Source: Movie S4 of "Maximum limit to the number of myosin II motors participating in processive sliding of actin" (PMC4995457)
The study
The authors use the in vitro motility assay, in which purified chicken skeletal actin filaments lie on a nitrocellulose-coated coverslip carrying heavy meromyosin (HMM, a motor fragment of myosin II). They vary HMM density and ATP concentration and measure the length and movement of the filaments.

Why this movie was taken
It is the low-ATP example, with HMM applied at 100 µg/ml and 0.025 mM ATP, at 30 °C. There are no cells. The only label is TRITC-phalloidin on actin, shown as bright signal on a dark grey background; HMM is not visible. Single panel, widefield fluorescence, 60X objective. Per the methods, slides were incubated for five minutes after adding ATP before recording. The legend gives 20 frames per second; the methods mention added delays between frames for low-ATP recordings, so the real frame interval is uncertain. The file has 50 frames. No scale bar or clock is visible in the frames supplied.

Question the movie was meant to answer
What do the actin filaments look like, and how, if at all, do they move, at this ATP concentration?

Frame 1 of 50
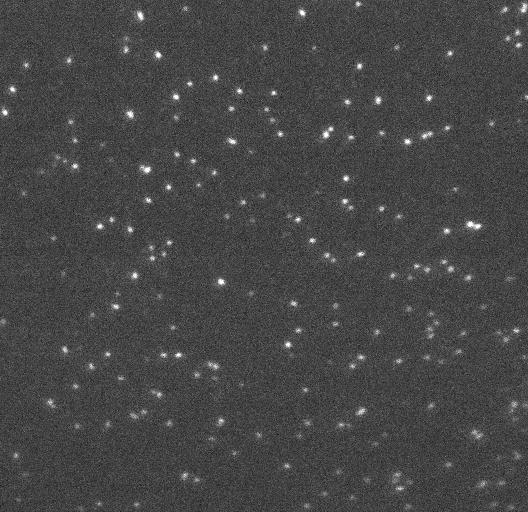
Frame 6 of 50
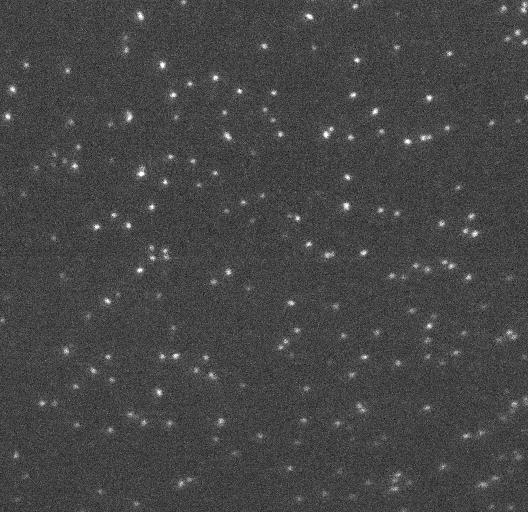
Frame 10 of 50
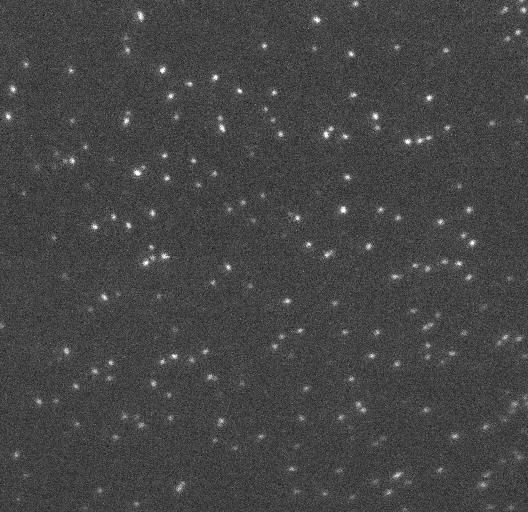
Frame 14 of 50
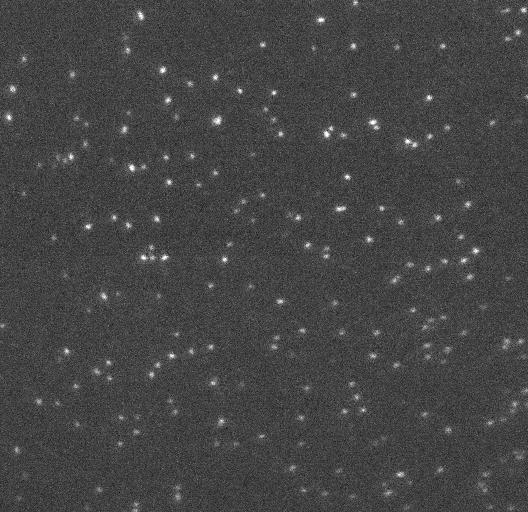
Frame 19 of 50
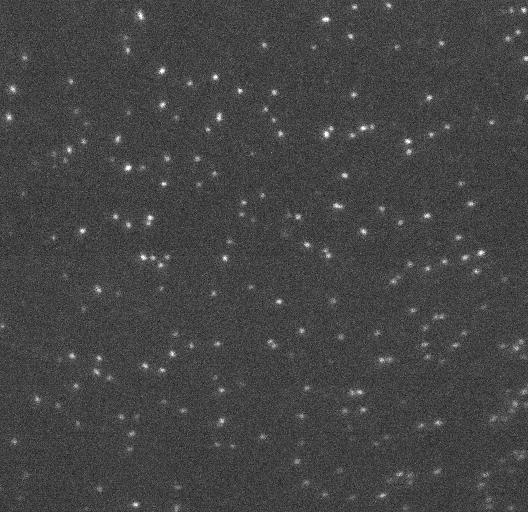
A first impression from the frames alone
A gliding actin fragment stops for many frames, then glides back the way it came. In the frames this isolated bright fragment glides away from the top edge until about frame 8, stays almost in place until about frame 25, then glides toward the top edge, nearly parallel to its first path and past its starting level. The notes do not mention it. Established: HMM drives actin with the pointed end leading, so one rigid filament should not back up along its track. Inference: a fragment short enough to be held by one or two rigor heads may swivel on them and restart facing the other way. Alternatively, two overlapping fragments of opposite polarity may take turns being driven, or a reverse-facing piece replaced it.

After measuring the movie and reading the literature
Tiny actin fragment pauses, turns, and heads back
A very short actin filament driven by muscle myosin at low ATP is held almost still for about 16 frames and then glides back beside its old path, and its faintly visible long axis turns along the way, so it most likely turned round rather than backed up.

What could not be tested comes first: without polarity marks the two ends of this fragment cannot be told apart, and what held it is unknown.

The event is real, in one fragment. It glides away from the top edge in frames 1-8, sits at one point with 0.1 px scatter to about frame 18, creeps a little, sits again to frame 25, then glides up past its starting level. Drift, repeated frames and mix-up with a neighbour are ruled out. It does not retrace its track: the way back lies 4-10 px to one side.

Myosin drives actin with one end leading, so a rigid filament should not reverse. The slightly elongated spot offers a test. Clearly elongated moving fragments point along their motion (97% of 67 windows within 30 degrees). Here the axis follows the inbound heading, turns from 118 to about 60 degrees on arrival, and follows the heading again outbound. Neighbouring static spots show no such change. The simplest reading is an arrested U-turn with the same end leading. Evidence against a smooth rotation also exists: two single-frame axes before departure go the wrong way, and the axis in frames 25-27 depends on optical correction. The clockwise sense is therefore inferred.

Two opposed fragments or a replacement are unlikely: brightness stays steady through the turn, the site is left empty and nothing else comes within 26 px until after frame 40. A free swivel on one head is not shown; the axis looked steady during the hold, though the spot was then too round for firm conclusions.

I tried to widen the claim and failed. Pauses preceded large turns more often than unpaused motion at one run length (12 of 30 against 22 of 242) but not at a slightly longer one (1 of 16 against 15 of 183). Across other pauses, the only informative large turn did not show the axis following. At 2 mM ATP one filament stays in place while its visible axis swings and bends, so holding and swinging do not need low ATP.

The source paper plots lengths, speeds and head numbers but no headings or tracks. The nearest opened paper reports long pauses between runs from strongly bound mutant heads; U-turns of HMM-driven actin are recognised. What remains new is a single instance combining the two: a small, ordinary result.

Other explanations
1. Backing up without rotation: about 0.04. Against: axis changes by about 60 degrees at entry, and lanes 4-10 px apart.
2. Rotation with the other end leading at restart: about 0.05. Not excluded without polarity marks; contrary to established unidirectional drive. The wrong-way axes at frames 23-24 leave the sense of the departure swing open.
3. Two overlapping opposed fragments: about 0.04. Against: no flux step, nothing left behind. A pair that stays bound throughout is not excluded, and flux correction is rough.
4. Replacement by another fragment: under 0.01 (no spot within 26 px in frames 1-40).
5. Detachment, free diffusion and rebinding: about 0.04. Hold scatter 0.1 px and a continuous trace argue against; frame gaps may hide a brief partial release.
6. Drift, focus, repeats: under 0.01.

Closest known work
Nearest: PMC5524339 (opened, passages): skeletal HMM mixed with a long-bound mutant myosin gives a filament with a long pause between runs. Same: stop-and-go, attributed to strongly bound heads. Differs: mutant; passages read report no turn-around. What is left as new: only that, in one wild-type, low-ATP fragment, the pause lies within a turn-around.
PMC3413815 (opened, passages): HMM-driven actin can make U-turns, prevented in channels under about 300 nm. Differs: no arrest.
PMC8866476 (opened, passages): fluctuating leading tip sets the path; actin path persistence length about 0.01 mm. Differs: microtubule simulation, no pause.
PMC6494787 (opened, passages): mentions random updates of actin sliding direction only.
PMC12056559 (abstract only): simulated end-pinned filaments rotate or beat.
Swivelling about a single motor is established knowledge, not retrieved here.

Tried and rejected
Pauses as reorientation points: depends on the run length chosen. Axis following heading across other pauses: 1 of 1 informative large turn did not follow, so no support. Handedness: 55 clockwise, 55 counter-clockwise, mean 2 +- 12.5 degrees. First count of 41 tracks turning more than 140 degrees: set aside, many are jittery and short. Two overlapping fragments: no flux step and no residual. PSF as the source of the axis: local static spots do not show the change, though the frames 25-27 axis is sensitive to the correction. Static spots have median aspect ratio 1.19, similar to this fragment during its hold, so hold-phase shape alone is weak evidence.

